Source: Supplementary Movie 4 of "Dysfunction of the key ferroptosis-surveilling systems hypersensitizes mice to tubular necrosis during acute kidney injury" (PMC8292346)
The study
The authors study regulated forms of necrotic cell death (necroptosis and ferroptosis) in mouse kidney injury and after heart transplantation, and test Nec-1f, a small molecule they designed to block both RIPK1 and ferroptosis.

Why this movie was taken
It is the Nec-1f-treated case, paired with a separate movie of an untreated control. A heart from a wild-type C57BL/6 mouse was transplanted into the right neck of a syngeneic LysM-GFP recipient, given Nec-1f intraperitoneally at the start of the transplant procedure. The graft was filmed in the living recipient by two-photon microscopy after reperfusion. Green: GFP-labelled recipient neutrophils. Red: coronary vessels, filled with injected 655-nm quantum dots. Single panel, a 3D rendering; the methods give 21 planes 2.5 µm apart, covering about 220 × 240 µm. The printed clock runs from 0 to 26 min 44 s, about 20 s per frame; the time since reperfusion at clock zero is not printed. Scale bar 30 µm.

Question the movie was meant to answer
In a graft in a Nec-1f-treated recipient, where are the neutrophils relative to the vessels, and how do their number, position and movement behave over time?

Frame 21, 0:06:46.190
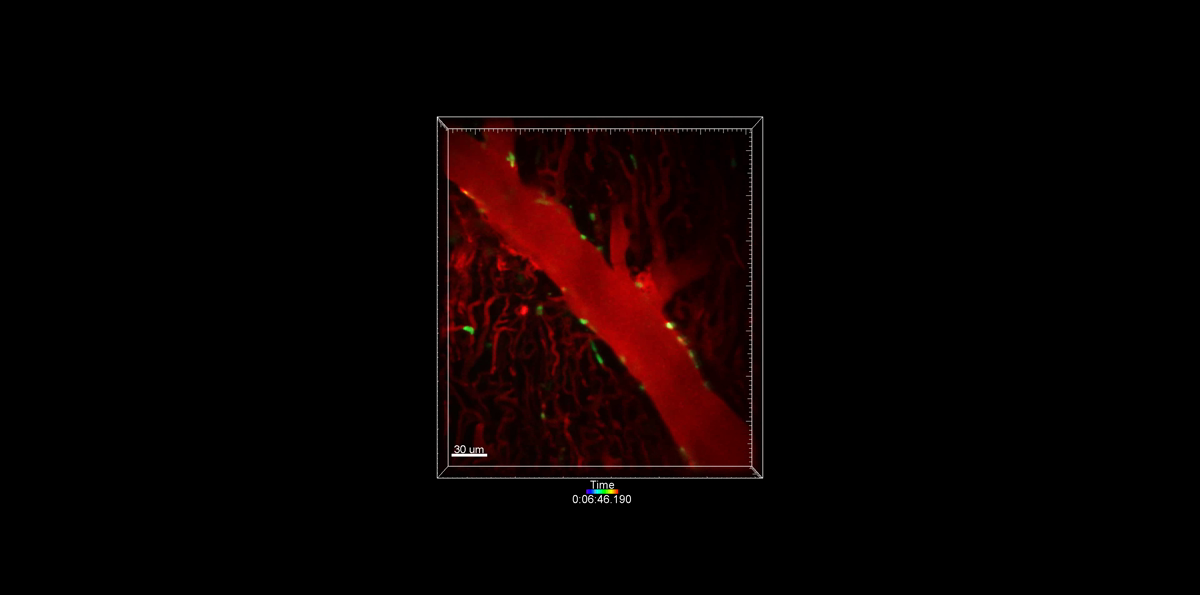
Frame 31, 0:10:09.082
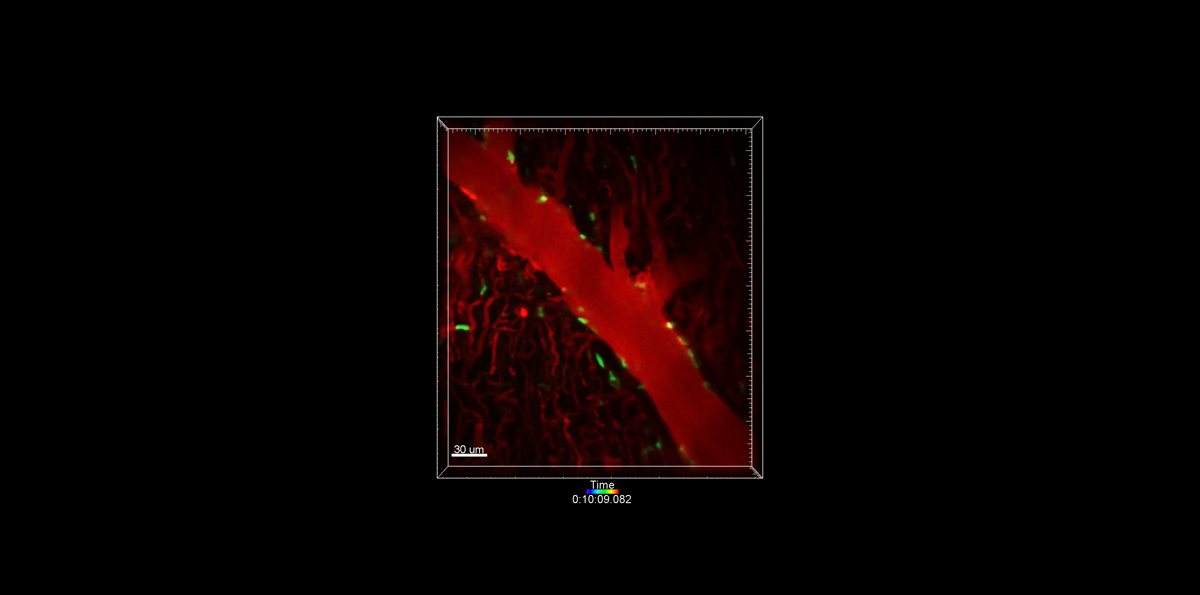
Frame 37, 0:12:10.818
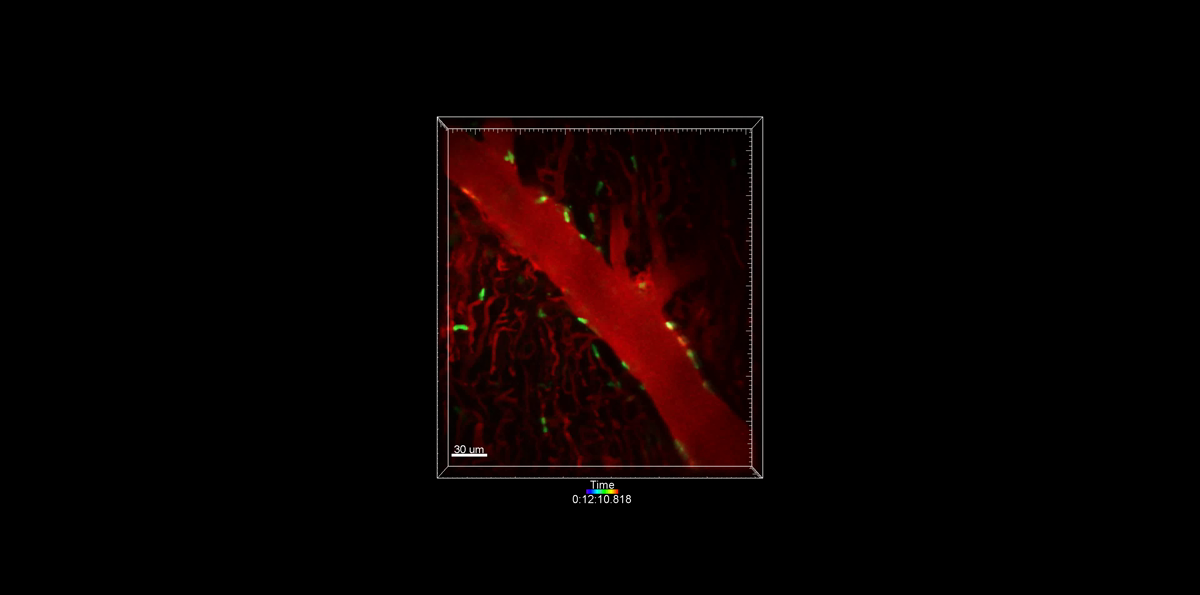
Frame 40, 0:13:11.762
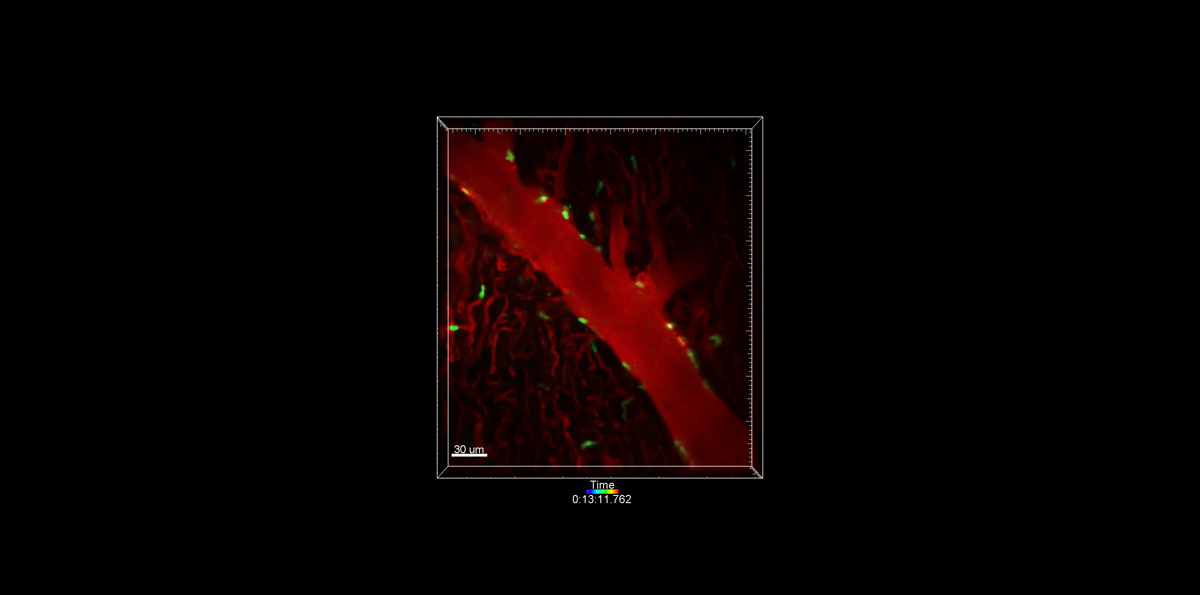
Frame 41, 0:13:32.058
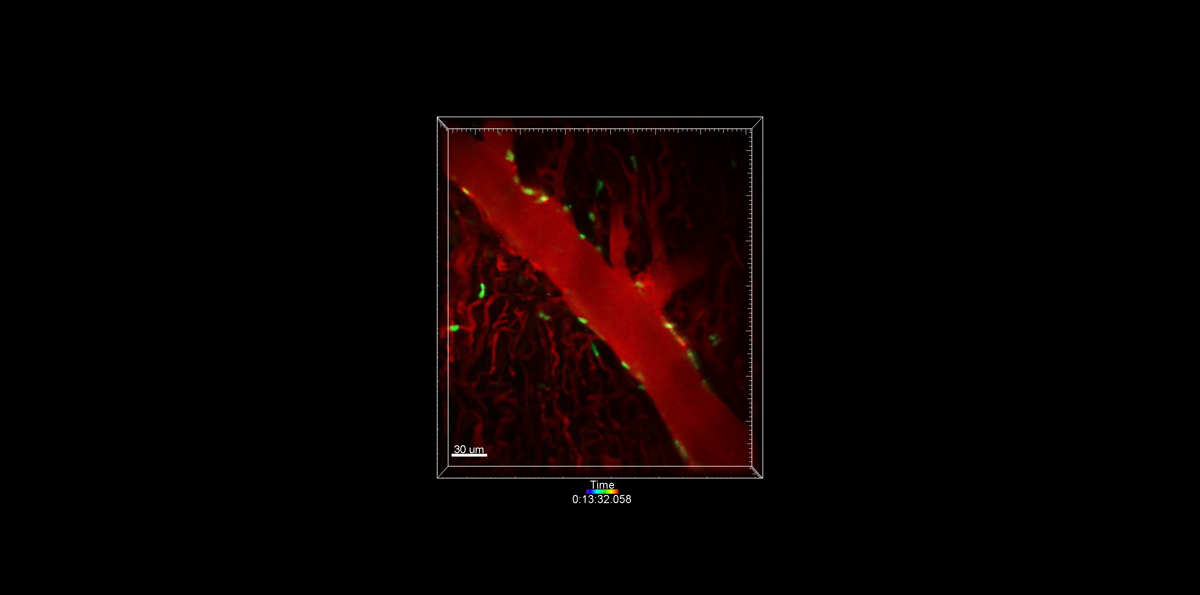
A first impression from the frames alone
A capillary neutrophil shuttles back and forth with growing excursions, then turns into another path. Seen: it enters and holds, moves several micrometres outward around frames 34-40, moves inward by roughly 15 µm to about frame 52, then outward by a similar or larger distance by about frame 61. From about frame 71 it elongates and moves along the boundary in a new direction. It shortens, bends and stretches at the turns. Known: neutrophils can crawl inside vessels independently of flow. Inference: one leg must run against steady flow, so this looks like intracapillary patrolling. Oscillating flow or swapping of cells at the boundary remains possible.

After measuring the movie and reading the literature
Neutrophil shuttles along one heart capillary, then exits
In a transplanted mouse heart, one white blood cell moved back and forth for about 15 minutes along a short capillary it filled, then left by a side branch; this looks like the capillary patrolling already described in hearts, but whether it crawled or was pushed was not tested.

Untested first: blood flow in this capillary cannot be read at 20 s per frame, so whether the cell crawled, or went against flow, is inference from one cell.

What is seen is clear. A neutrophil about as wide as the capillary holding it enters at the left edge of the field and stays in a segment about 17 µm long joining two forks. The vessels do not move. The cell reaches the inner fork by frame 18, turns, returns to it by 27, drifts to the outer end by about 40, goes back by 51, and reaches the outer fork by 60-61. After about three minutes it threads into a narrow side vessel. Of five turns, three lie within 1 µm of the inner fork, one lies 2 µm from the outer fork, and one is mid-segment. The first reader missed the two early excursions, and the growth he or she saw is only in the outer turning point.

Crawling or pushed? The slow speed (median 5 µm/min), draping into a branch and withdrawal at two of three inner turns, and a thin front leading the body in the exit branch suggest crawling. Against this, a passive plug would also stop and drape at forks, and inside the segment front and rear move together. A second capillary cell 121 µm away also shuttles. Its velocity is unrelated to this cell's (r = -0.09), but its position tends to follow (r = 0.54, p 0.10) and its three turns fall close to this cell's (p 0.06). That is not significant, yet it leans towards shared pressure changes. The neighbour in the connected vessel gives no significant coupling over 18 steps. Field-wide brightness steps do not predict this cell's movement. I put crawling at about 60% and passive pushing at about a third.

The source paper shows stills of this field in Fig. 5G and plots rolling, recruitment, density and extravasation, not capillary shuttling; the supplement adds only the movie legends. The behaviour is known: neutrophils patrolling short capillary lengths were reported in sham and reperfused beating mouse hearts in PMC6803816, and back-and-forth crawling in skin capillaries in PMC4192594. Fork choice also has precedents. What remains new is one example in a heart graft with turns located against a fork. The control movie is too crowded to compare, so nothing can be said about Nec-1f. It is a well-resolved new case of a known kind, of modest interest.

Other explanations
1. Passive plug moved by small alternating pressure differences: about 33%. For: fills the lumen; the A-C position and turn-time leanings above; the neighbour in the connected vessel moves away in the same along-path direction at f41-43. Against: no velocity coupling in either pair; the neighbour's largest downward step (f32) has no counterpart. These tests are weak (18-30 steps).
2. Different cells swapped at the field edge: about 5% for f60-71; not for the turns at f18, 23, 27 and 51 (continuous blob).
3. Drift, heartbeat, rendering: <1%.
4. Imaging or perfusion steps: red rises field-wide by >4% into f3, 8, 15, 22, 29, 41, 42, 70, 71, 76, 78 and 79; green of steady cells steps partly with it (r = 0.50), suggesting an optical cause in part. Steps lie near some turns and the exit, but no more than chance (mean 3.2 frames, p 0.24) and do not predict this cell's displacement (r = 0.05, p 0.35). Mean displacement of all cells rises slightly with step size (r = 0.18, p 0.05), possibly through segmentation; a perfusion jolt is not excluded.
5. A LysM-GFP monocyte: possible; motion unchanged.

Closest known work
Nearest: PMC6803816 (opened), beating mouse heart, sham and reperfused: some neutrophils 'moving short distances or patrolling the length of the capillary' (Fig. 2G, sham). Same: organ, vessel class, slow short-range patrol. Left as new: a transplanted heart, and repeated turns located against forks, in one cell.
PMC4192594 (opened): skin capillaries near S. aureus; sausage-shaped neutrophils crawl 'back and forth', with and against flow, depending on CD18 and alpha-4 integrins. Differs: skin, infection.
PMC7220926 (opened): successive neutrophils take alternate branches at bifurcations. Differs: directed pairs.
PMC10150694 (opened): HL60 cells at forks extend competing fronts and retract one. Differs: in vitro.
PMC11367956 (opened): LysM-GFP heart imaging, crawling along vessels; no shuttling in passages read.
Li et al. 2019, the related heart-graft study, was met only as a citation and not checked.

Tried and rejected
Edge detection across frame lines gave a false fixed edge; redone inside the field. First reversal counter never triggered; corrected in a check. Coupling to neighbour B: not significant. Coupling to the second shuttler: none by velocity, a non-significant lean by position and turn times; my first statement that this cell is out of step was too strong and is withdrawn. Leading-edge-first test inside the segment: unresolved. Local dye change at the turns: rejected, steps are field-wide. Step-motion link: absent for this cell, borderline for all cells. Control-movie track counts (164-184 tracks, many reversing): rejected as a comparison because of crowding.

